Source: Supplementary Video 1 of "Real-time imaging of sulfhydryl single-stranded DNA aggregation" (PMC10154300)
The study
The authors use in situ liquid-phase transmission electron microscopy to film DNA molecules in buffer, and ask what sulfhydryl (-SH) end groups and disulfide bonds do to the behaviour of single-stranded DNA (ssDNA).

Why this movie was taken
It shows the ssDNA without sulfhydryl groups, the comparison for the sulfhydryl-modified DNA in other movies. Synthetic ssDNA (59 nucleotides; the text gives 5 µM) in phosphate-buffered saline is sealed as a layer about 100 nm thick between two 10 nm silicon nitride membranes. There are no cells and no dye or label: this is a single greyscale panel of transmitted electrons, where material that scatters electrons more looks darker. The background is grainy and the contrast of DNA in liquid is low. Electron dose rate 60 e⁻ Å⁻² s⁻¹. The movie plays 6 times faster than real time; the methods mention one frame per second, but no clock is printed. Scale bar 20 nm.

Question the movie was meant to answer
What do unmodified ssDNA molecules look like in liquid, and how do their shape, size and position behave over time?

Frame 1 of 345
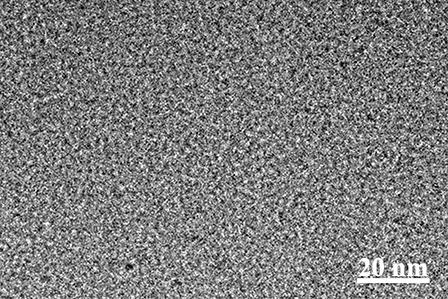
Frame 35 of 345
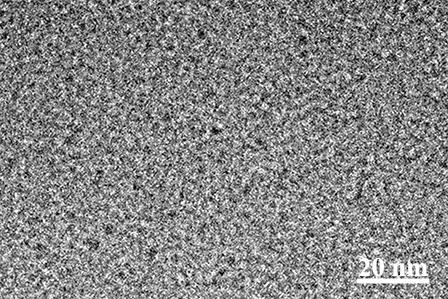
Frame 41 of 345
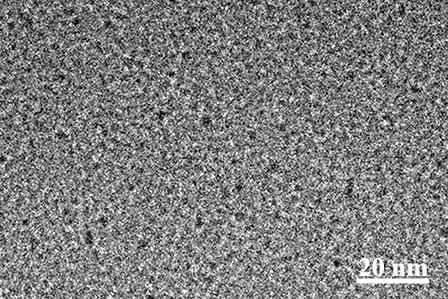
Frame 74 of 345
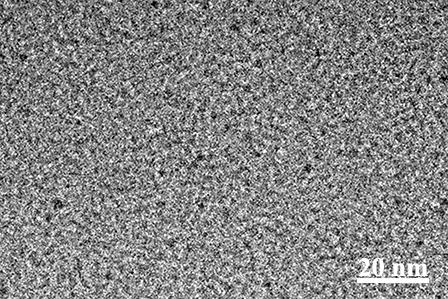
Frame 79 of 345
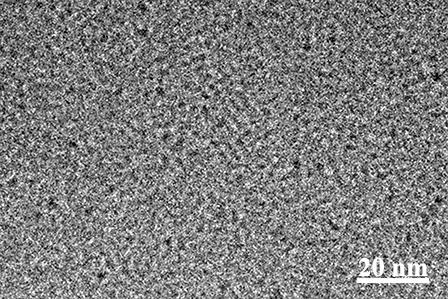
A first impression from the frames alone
The presumed DNA globules survive an electron dose that should destroy organic molecules. Seen in frames: globules can be followed for tens to about 200 frames with no general fading, swelling or loss beyond drift out of view. The stated dose rate is 60 electrons per square angstrom per second. If a frame is about one second, the whole movie delivers about 20,000 electrons per square angstrom, and the globule followed for 200 frames receives about 12,000. Established knowledge: biological molecules usually lose structure at tens of electrons per square angstrom, and radiolysed water cuts DNA strands. Inference: the globules may be a beam-hardened or crosslinked residue, a salt-rich condensate that has replaced intact DNA, or strands whose mass remains although their chemistry does not. This bears directly on what the movie compares with thiol-modified DNA.

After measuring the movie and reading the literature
Tracked "DNA" dots keep their darkness under beam
In this one movie, the dark dots taken to be single DNA strands keep, for as long as each can be tracked, about the same darkness and width under an electron dose far above what DNA chemistry is expected to survive; whether they are intact DNA, damaged DNA or something else was not tested, and the dose is probably about five times lower than the first reader thought.

What could not be tested comes first: there is no DNA-free movie, no dose series and no recovered DNA, so the identity of the dots is inferred. Constancy is also shown only while a dot is tracked; 39 of 73 tracks end inside the field, for reasons not separated.

The movie shows small dark globules that the paper takes to be single 59-nucleotide strands. Their persistence is real. The field drifts about 90 nm and jumps once, between frames 318 and 319. After correction, 47 tracks last at least 60 frames and one lasts all 345. In 69 tracks the last third has 0.96 of the contrast of the first (95% interval 0.92-1.04); random positions give none. The large globule, linked from frame 162, ends no fainter. Some measurements lean the other way: a weighted pool falls 2.8 +/- 1.3 % per 100 frames, three of five long tracks fall, peak amplitude drops 4 % and width rises 3 %. Slow loss is possible; steady large loss is not seen.

Level contrast repeats in one of three other movies, dilute thiol-DNA. In two 5 uM thiol-DNA movies contrast falls 11 and 18 % per 100 frames. The method can therefore see fading, but stability is not general to these preparations.

The dose needs correction. Three timed panels of Fig. 3a match frames 1, about 150 and about 300 of Video 4: about five frames per second, not one. If Video 1 is the same, it carries about 4,100 rather than 20,700 electrons per square angstrom, still far above usual biological limits (established knowledge).

Intact chemistry is thus unlikely, yet retained mass is not paradoxical. Irradiated dilute polymers can crosslink into compact coils; that mechanism was not observed here. The globules move far too slowly for free DNA, which suggests surface holding.

Size and number raise a further doubt. A compact 59-mer should be about 3.2 nm wide; a sphere of the published 1.4 nm holds about 1.5 kDa. About 39 globules appear where about three strands are expected. Adsorption could explain number; apparent width may understate size. Salt, residue or fragments remain open.

The paper argues from dose rate alone and its gel tests unirradiated DNA; referees raised strand breaks and crosslinks. The observation stands for tracked dots; the hardened-residue reading is plausible but unproven. Next: DNA-free buffer at the same dose.

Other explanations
1. Intact single ssDNA, as the paper assumes: about 0.05. For: sample composition; gel of unirradiated ssDNA shows one band. Against: dose; the published 1.4 nm mean diameter as a sphere holds about 1.5 kDa, while a compact 18 kDa 59-mer would be about 3.2 nm (inference at 1.7 g/cm3).
2. Not DNA at all (phosphate/salt precipitate, membrane residue, contamination): about 0.28. For: about 39 spots per field against about 3 expected in a 100 nm layer at 5 uM; the size deficit; median single-frame SNR 3.0 over 30 tracks, implying about 3.6 % contrast if noise is Poisson-limited (rough because the video is processed). Against: adsorption also raises number; sister movies differ with SH group and concentration, but without replicates or buffer control.
3. Noise or codec artefact: about 0.02. Against: bright-polarity and random-position nulls, persistence after drift correction.
4. Lower dose than stated (can coexist with 1-3): a fivefold frame-rate correction is likely (about 0.85), still far above biological limits; beam blanking cannot be excluded.
5. Tracking selection hides fading (can coexist): fading dots would be cut from the sample. Not excluded; the same pipeline does detect fading in Videos 2 and 4.

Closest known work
PMC10154300 (source, opened): same movie; asserts negligible damage, does not test contrast against accumulated dose. Nearest other paper opened: PMC11261809 (by keyword; only short introductory passages returned), a critique of high-resolution liquid-phase biological EM that cites earlier rebuttals of claims to overcome radiation damage; same concern, no DNA persistence measurement seen in what was returned. PMC8622303 (opened by keyword): intense pulsed irradiation of dilute aqueous polymers gives internally crosslinked compact coils; a plausible mechanism, for synthetic polymers. PMC11681318 (search abstract only, not opened): radiolytic polymer damage in LP-TEM. Left as new: only the per-object contrast measurement against time in this movie and the frame-rate correction. Six searches found no equivalent for ssDNA, a weak negative.

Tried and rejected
First drift solution broke near the end of the movie; traced to a real stage jump at frames 318-319 and corrected. Late density decline not claimed as dose loss because of that jump, nor ruled out. Fixed-position correlation falls to about 0 by 40 frames: it runs against simple fixed deposits, since globules also wander relative to the drift frame, so per-object tracking was needed. Shared footage of Videos 2 and 4: best score no better than mirrored null (0.165 against 0.168), left open. The first reader's 20,000 e/A2 rejected as a probable fivefold overestimate. One analysis ran out of memory and was rewritten. Not run: fate of the 39 tracks that end inside the field; direct frame timing of Video 1.

